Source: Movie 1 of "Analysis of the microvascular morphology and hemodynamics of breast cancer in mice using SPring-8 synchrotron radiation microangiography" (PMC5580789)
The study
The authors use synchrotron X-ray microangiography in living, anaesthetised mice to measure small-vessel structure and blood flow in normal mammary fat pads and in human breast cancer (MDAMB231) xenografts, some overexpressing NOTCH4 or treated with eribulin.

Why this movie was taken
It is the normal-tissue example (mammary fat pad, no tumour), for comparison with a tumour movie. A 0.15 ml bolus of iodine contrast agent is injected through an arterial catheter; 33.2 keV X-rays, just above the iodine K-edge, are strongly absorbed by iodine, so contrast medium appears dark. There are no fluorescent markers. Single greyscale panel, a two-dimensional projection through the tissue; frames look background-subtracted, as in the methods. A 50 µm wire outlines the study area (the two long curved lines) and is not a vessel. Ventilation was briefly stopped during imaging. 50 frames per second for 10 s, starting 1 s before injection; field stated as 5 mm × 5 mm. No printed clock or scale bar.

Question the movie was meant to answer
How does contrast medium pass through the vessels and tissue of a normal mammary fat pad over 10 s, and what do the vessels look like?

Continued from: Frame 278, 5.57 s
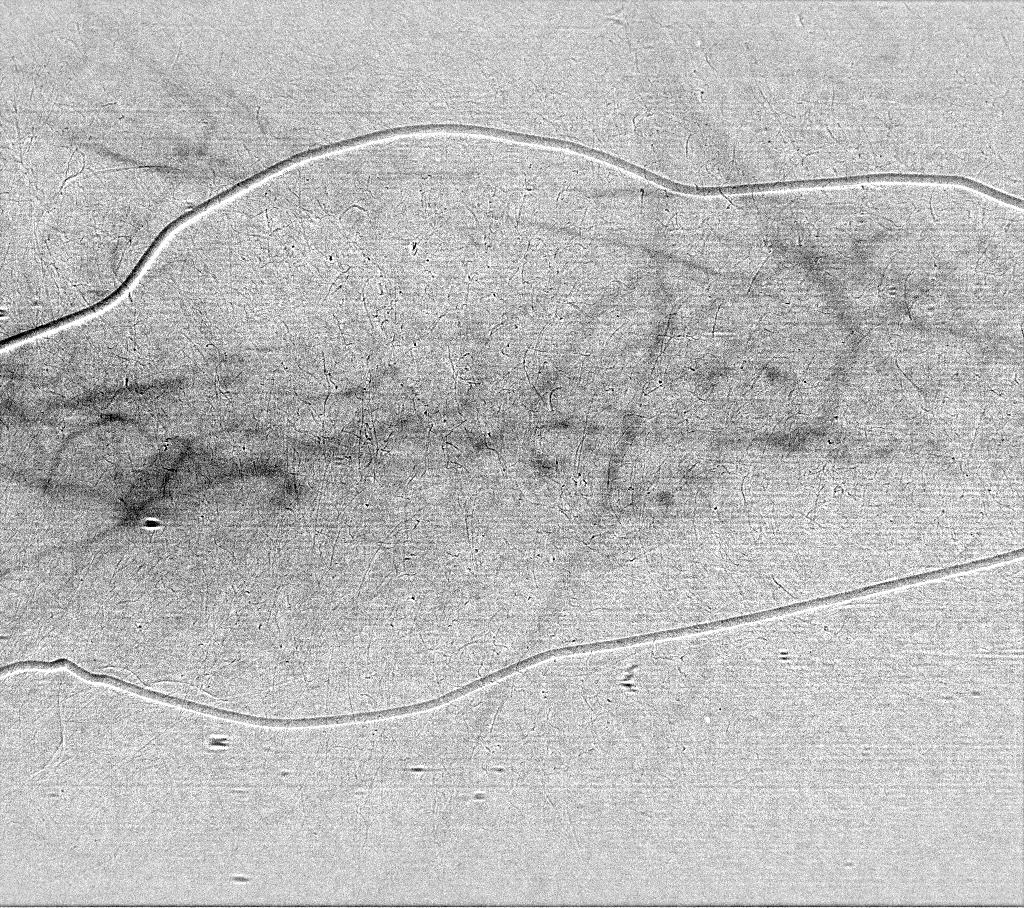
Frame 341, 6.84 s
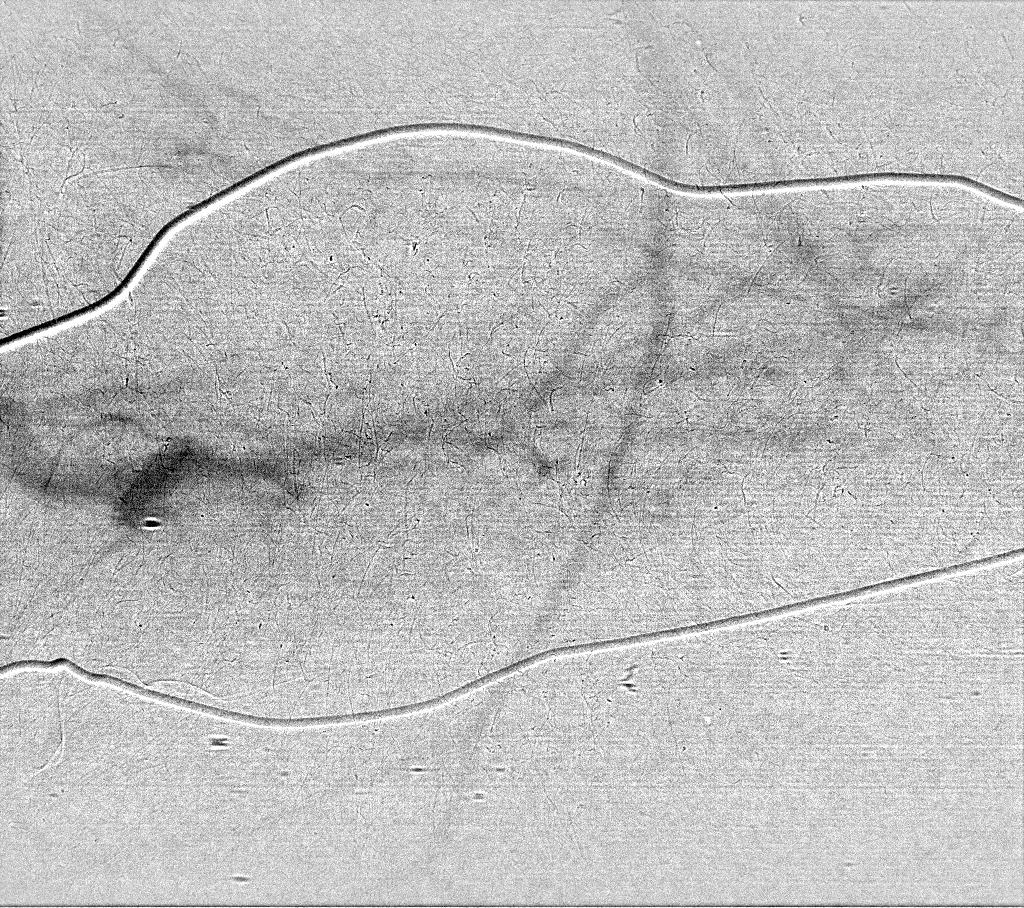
The fat pad is now mainly in venous drainage, with iodinated blood leaving the exchange bed through a few wide collecting veins. A broad trunk darkens along the pad's length, joined by curved tributaries at its far end, and leads to the segment beside the coil, now about three times the wire's width. A wide curved band from there to the pad's near end fills slightly later than that segment, so blood probably drains that way, although no moving front proves it.

The oblique channel across the lower wire proves to be one long vein that crosses the pad and continues beyond both wires. Its stretch beyond the upper wire reaches half its contrast only near 5.9 s, almost a second after the lower-wire end, so it probably drains toward the upper wire. The wide channel joined to the curved vessel fades, as does the oblique venule below the coil, so these probably drained faster beds.

The fine patches and part of the haze clear as the veins darken, which favours passage through vessels for most of the iodine. Vessel-poor patches still keep roughly 60 to 80% of their peak darkening, however. Slow capillaries could hold it, as could agent that has entered the interstitium. The tissue shifts again near 6.3 s, with the wire's edges at their strongest, but the broad veins persist through it.

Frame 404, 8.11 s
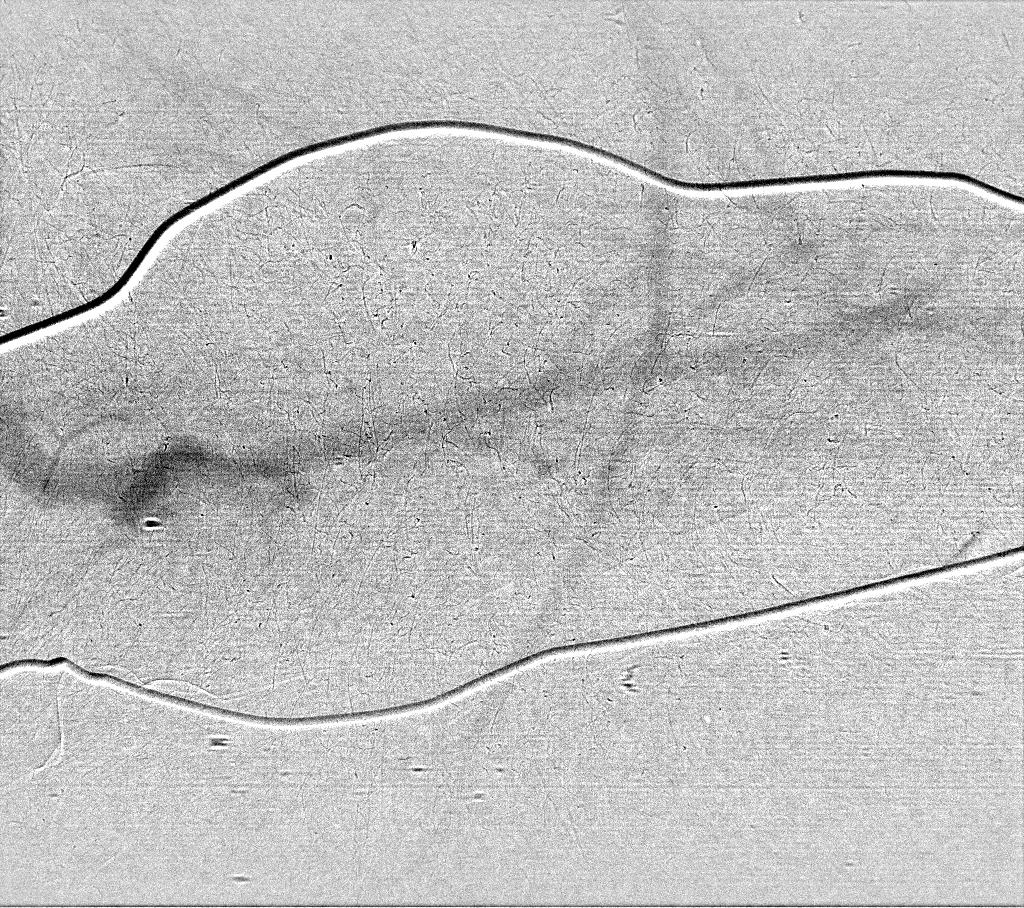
The fat pad is now in late venous washout, with iodine clearing from small tributaries while the main collecting trunk still carries it. The curved tributaries at the far end and the fine branches above the lower wire fade steadily, whereas the trunk remains a broad, continuous band as far as the segment beside the coil. That segment also pales slightly, so the trunk is probably receiving increasingly dilute blood from slower capillary beds.

The long crossing vein loses contrast first beyond the lower wire and keeps it longer beyond the upper wire, where it is wider. Iodine-free blood therefore seems to follow the same order as the iodine did, which strengthens the reading that it flows toward the upper wire, although side tributaries could also keep that end dark.

The general haze thins to about half its peak. That fits washout of small vessels, but the slow remainder does not exclude agent in the interstitium. At the near end a thin arc, a small vessel already seen during the capillary phase, still holds iodine on its old path. The short line beside the lower wire sharpens along with the wire's edges at 8.11 s, so slight tissue movement explains that line better than new filling.

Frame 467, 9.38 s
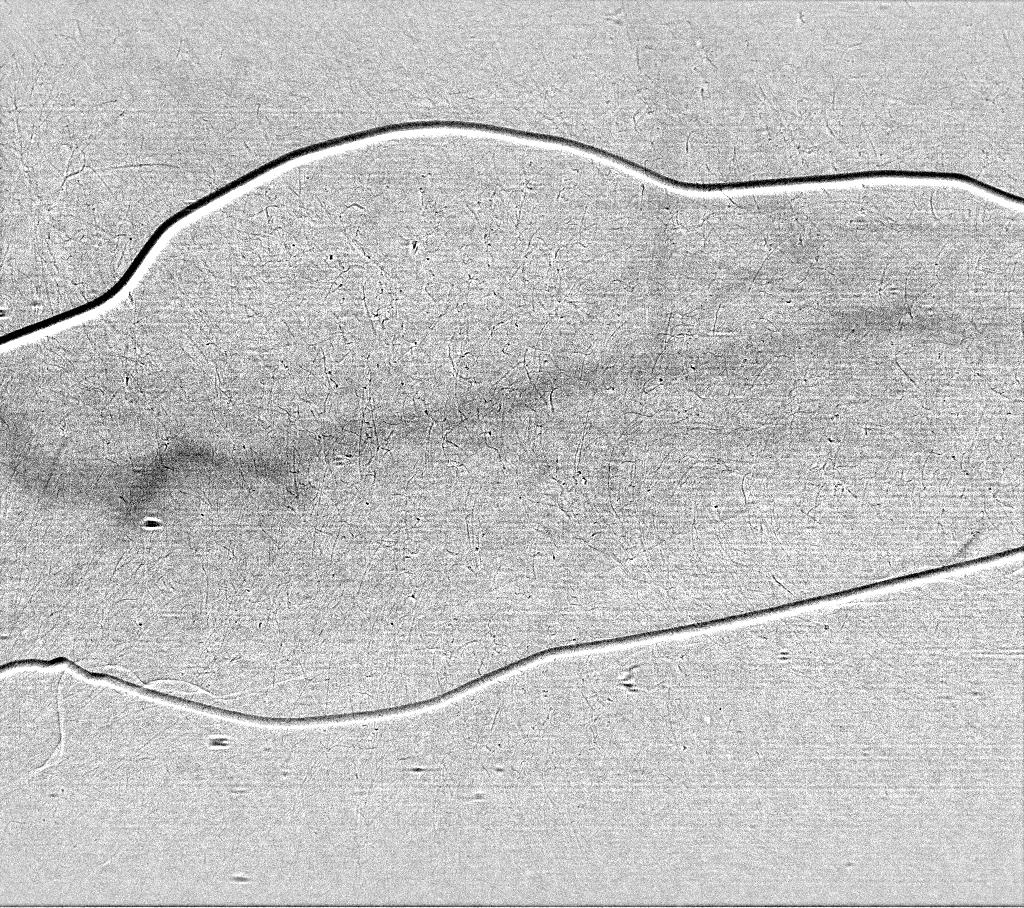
The fat pad's veins are nearing the end of washout, as iodine-poor blood arriving from the capillary beds dilutes what remains. The main trunk stays traceable along the pad but pales steadily, as do its coil-side segment and the curved band at the near end. Its persistence 7.7 s after arterial arrival probably reflects slower beds still draining into it, perhaps with dilute recirculated iodine.

The long crossing vein clears from the lower wire inward. By 9.38 s only a faint stretch remains, mainly from the trunk toward and beyond the upper wire, strengthening the inferred flow in that direction. The thin arc at the near end also fades after 8.33 s, as a small vessel clearing iodine would. The short line beside the lower wire returns with the sharpened wire edges at 9.38 s, still favouring movement there.

The background haze has almost stopped thinning, holding near half of its peak. No new patch appears, but this plateau means the tissue has not emptied: dilute iodine in capillaries, recirculation and agent in the interstitium could all contribute.

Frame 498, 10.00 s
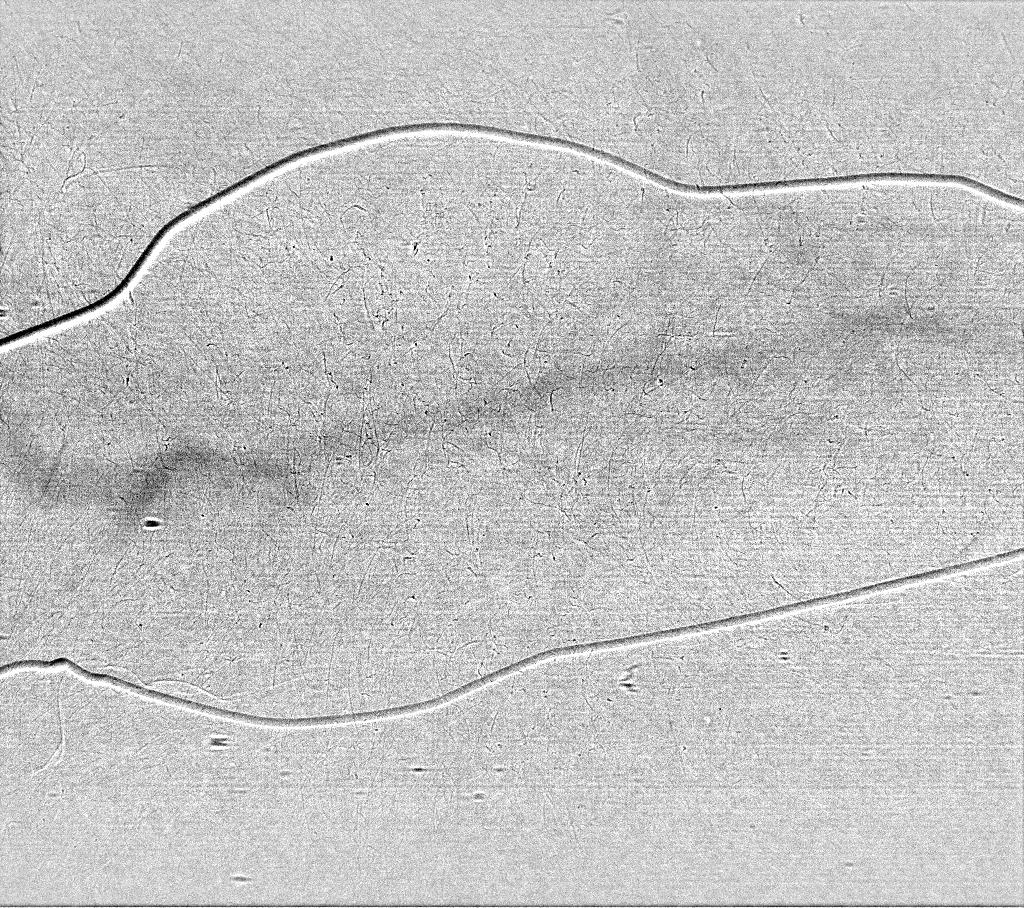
The fat pad ends the recording in slow venous washout, with its collecting trunk still carrying dilute iodine about 8.3 s after arterial arrival. The trunk, coil-side segment and near-end band pale only slightly over these 0.6 s, and a faint trace of the crossing vein remains toward the upper wire. Iodine spread along the main artery within a fraction of a second, but capillary paths differ in length and speed, so their outflow probably reaches the veins spread over many seconds. Recirculating iodine could prolong this tail.

The tissue between the veins keeps a diffuse darkening of a little under half its peak. Since the blood leaving still carries iodine, much of this may lie in capillaries and venules, but small iodinated agents can pass continuous endothelium (PMC5101864), so some may be interstitial. These frames cannot separate the two, nor measure exchange with adipocytes.

The wire's edges and the short line beside the lower wire weaken after 9.38 s, strengthen near 9.90 s and weaken again, while the veins stay steady. In this late part of the recording such large shifts come roughly every 0.6 to 0.7 s, too slowly for the small 0.2 s pulse that runs beneath them, so they are more likely breathing efforts or body movement than heartbeats.

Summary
A normal mammary fat pad receives blood through a few arteries, spreads it through capillaries among the adipocytes and collects it in wider veins. Iodine in the plasma made this sequence visible. From 0 to 0.93 s the pad was at baseline, its margin nudged slightly about five times a second, probably by the heartbeat. The first artery appeared at about 1.67–1.69 s, and the front crossed most of the pad at roughly 20–30 mm/s by 1.85 s. A patchy haze began near 2.0 s and peaked between about 4.0 and 5.3 s, probably iodine in unresolved arterioles, capillaries and venules. The inlets cleared from about 3.1 s. A vein beside the tortuous artery was visible by 4.31 s, others by 5.57 s, and a collecting trunk dominated by 6.84 s. Arteries then cleared, leaving a paling trunk at 10.00 s and haze at a little under half its peak. This order fits passage mainly within vessels, slowed and spread out by the microcirculation, with an uncertain share entering the interstitium.

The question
The movie answers this partly. It clearly shows the order of passage: arteries from 1.67 s, haze from about 2.0 s, venous drainage from about 4 s and washout through 10.00 s. The vessels form a sparse network: narrow, sharply outlined arteries about as wide as the 50 µm wire, with tapering branches and a local coil, then fewer, softer-edged veins two to three times as wide. The frames at 3.04 and 8.11 s show this contrast best. Individual capillaries are not resolved and projection merges overlapping vessels. Flow direction is supported for the main artery and the long crossing vein, but only inferred for the trunk. Washout is unfinished, so small leakage can be neither shown nor excluded. In the companion tumour movie some patches kept about 70–85% of their peak haze at the end, against a little under half here; one movie of each cannot establish a difference.

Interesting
First, the late trunk runs alongside the main artery, about 0.12–0.17 mm from it along the middle of the pad, and the tortuous artery is also replaced by a vein on nearly its own course. They may be artery–vein pairs, which could allow heat or signals to pass between them. I am fairly sure of the shared projected course, but not of contact or function. Three-dimensional imaging with smooth-muscle and endothelial staining could test it.

Second, a separate, darker arterial vessel fills and clears from its blunt end toward a tight coil. The blunt end is probably an inlet seen end-on, and the coil may be slack that lets the vessel follow deformable fat. The order is clear; the coil's role is a guess. Imaging while gently stretching the pad would show whether it straightens.

Third, some probable veins fade by 6.84 s while the trunk persists to 10.00 s, suggesting fast and slow capillary paths. I am moderately sure, since recirculation, a prolonged bolus or return of agent from the interstitium could also sustain the trunk. Recording the arterial input, fitting regional transit times and repeating the run with an agent too large to leave the vessels would separate these.

